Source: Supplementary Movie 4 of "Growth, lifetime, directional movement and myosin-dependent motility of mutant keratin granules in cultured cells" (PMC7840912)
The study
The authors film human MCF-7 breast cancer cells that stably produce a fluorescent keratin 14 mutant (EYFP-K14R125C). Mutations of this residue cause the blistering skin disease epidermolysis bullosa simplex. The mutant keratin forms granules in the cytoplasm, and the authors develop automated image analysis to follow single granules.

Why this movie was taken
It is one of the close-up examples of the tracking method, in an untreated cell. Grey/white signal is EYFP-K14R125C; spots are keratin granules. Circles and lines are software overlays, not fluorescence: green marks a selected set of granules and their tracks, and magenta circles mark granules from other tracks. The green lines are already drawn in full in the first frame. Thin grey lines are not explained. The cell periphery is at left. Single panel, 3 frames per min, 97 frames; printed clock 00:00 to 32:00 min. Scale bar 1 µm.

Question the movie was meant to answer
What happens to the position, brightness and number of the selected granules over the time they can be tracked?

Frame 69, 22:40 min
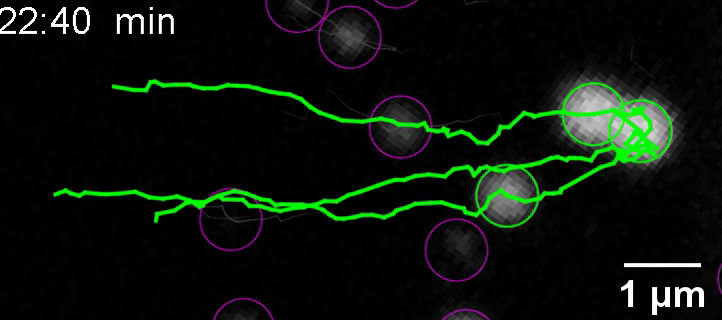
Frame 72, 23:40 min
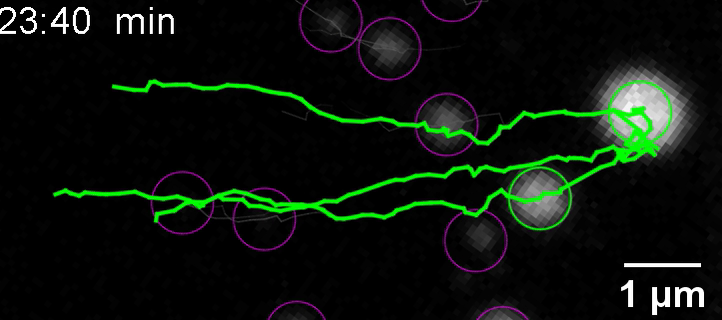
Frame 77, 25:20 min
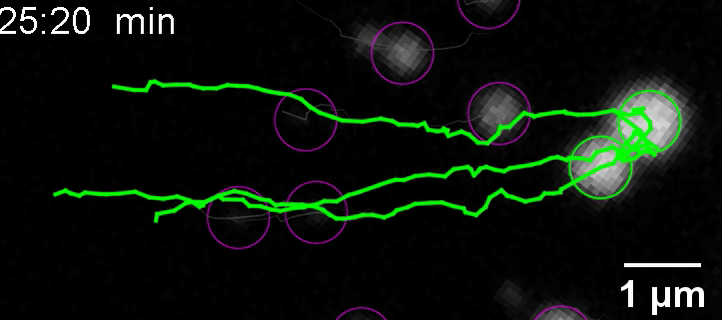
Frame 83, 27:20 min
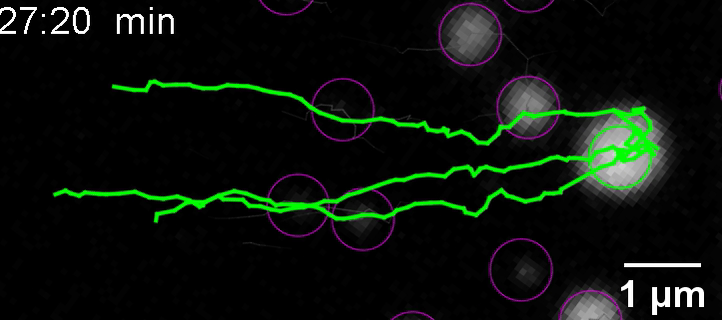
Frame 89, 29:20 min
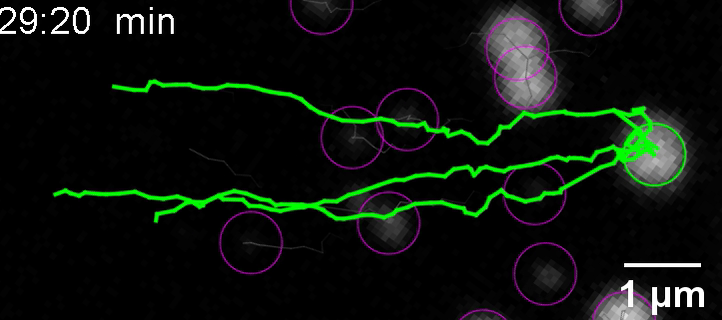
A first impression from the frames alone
Granules snap into contact over several tenths of a µm within one 20 s interval, at least three times. Seen: the first and second granules (22:20–22:40), the third and the fusion product (25:00–25:20), and the bright neighbouring pair (29:00–29:20) drift slowly, then close by about 0.4–0.5 µm in one frame interval, far faster than the usual 0.2–0.6 µm/min. Each pair then becomes elongated and rounds up in one to two minutes. In the first and third cases both partners move toward each other. Inference: uniform inward flow does not explain a mutual approach. Surface cohesion after a first touch, a local actomyosin contraction, or release of stored elastic strain could. Rounding suggests a rearrangeable, gel- or liquid-like body.

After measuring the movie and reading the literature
Keratin granules rarely jump together; no contact snap
Of three reported "snaps" between mutant keratin granules, only one is a clear half-micrometre jump; the other two are smaller and exaggerated by the tracking circles, and fusing pairs in a whole-cell movie do not speed up measurably as they near contact.

Mutant keratin 14 granules drift inward from the cell edge, grow, fuse and dissolve. The first reader proposed that before fusing they snap together over 0.4-0.5 µm in one 20 s interval, in three pairs.

Re-measured with the coloured overlays masked, 1 of 3 events holds at the claimed size. Between frames 76 and 77 one granule moved 0.56 µm and the separation fell from 1.52 to about 0.9 µm, from clearly separate to touching. The other two pairs closed by 0.26 and 0.22 µm, while the software circles report 0.39 and 0.52 µm. A detector tuned to 1 µm blobs pulls overlapping spots together, as synthetic pairs confirm. The first pair's step was nevertheless abrupt, after several frames of little change, and occurred as the blurred images met. All three pairs elongate and round up within one to two minutes.

Do granules about to fuse accelerate? In Movie 1 the step that first carries a pair across a given gap has the same median, 0.135-0.140 µm, whether the gap is 0.12 µm (501 pairs) or 1.0 µm (240), and large steps are no commoner at contact. Movie 7 shows no rise at contact, before or after blebbistatin, but with only 48 and 58 pairs. Across all neighbours, mean closing shrinks with the gap, as in a converging flow. Two limits matter: 16 of 615 Movie 1 mergers scored from wider gaps were left out, which could raise large contact steps from 1.6% to at most 4.6%, and events hidden by overlap or faster than 20 s are invisible.

Large jumps into contact are rare but not unique: 8 of 501 in Movie 1, at least one a linking error. The jump here was not a camera shift, because two unrelated granules advanced by about 0.3 µm while others barely moved. That a contraction caused it is a guess from one frame; a released tether or out-of-plane motion remains possible.

The source paper reports rapid fusion, calls it random, and links granule transport to actomyosin flow. Its speeds are eight-frame averages and Fig 2E is sampled every 100 s, so single-interval jumps and rounding times are not reported or plotted there. Searches found no earlier measurement.

Verdict: fusion and rounding are real in these three pairs, one jump is real, and a general snap into contact is not supported in the two cells measured. The cause of the jump, and any pull in the seconds after touching, are untested; seconds-scale volume imaging with an actin or myosin marker would be needed.

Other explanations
1. Cohesion after touch: plausible for the collapse and rounding (about 65%) and possibly for part of the pair 1 step, whose images had just met. Against: still-resolved Movie 1 pairs at gap 0-0.1 µm show no net closing and stay near contact for a median of 4 frames before being scored merged. As cause of the pair 2 jump: about 10%.
2. Local actomyosin contraction: fits uneven advance of neighbours at pair 2; about 45% for pair 2. Against or neutral: Movie 7 keeps large contact steps after blebbistatin (3 of 58 versus 1 of 48), too few to test, and slower flow confounds it.
3. Released strain or broken tether: a dim granule about 0.8-1 µm away is gone from its place at the jump, fate uncertain; about 15% for pair 2.
4. Out-of-plane movement or projection: not excluded; about 10%.
5. Stage drift or missing frame: disfavoured by unequal displacements and a continuous clock, although 76-77 is the largest whole-frame difference and has the largest median step, so a regional change is real.
6. Pure localisation artefact: part of pairs 1 and 3, not pair 2.

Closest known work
PMC7840912 (source, opened and read): the nearest; same granules, fusion and actomyosin-linked motion. New here: only the single-interval pair measurements, the contact test and approximate rounding times. PMC7177522 (opened, passages only): model of keratin particles carried on actin in mutant cells; particles merging into filaments, no granule coalescence kinetics in those passages. PMC9000090 (not opened, abstract): pulsatile actomyosin cortex model; relevant only to an inferred surge. Searches gave no paper measuring snap-in of keratin granules; weak evidence of absence.

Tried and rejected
Stage drift and splicing. Software circles and smoothed peaks as positions, replaced by masked fits with free and fixed widths, a soft-disc model and second moments; the max-overlap model diverged for pair 2 and was discarded there. Moments are invalid for pair 2 before contact (separation larger than the window). Matching pair 2 to Movie 1 gave four candidates, not verified. The rise in mean closing just before merging in Movie 1 (0.04 to 0.08 µm per frame), and contact steps about twice the preceding step (0.138 versus 0.068), would favour acceleration; the same doubling occurs when first crossing any other gap, so it is selection. Movie 7 drug comparison: too few events.

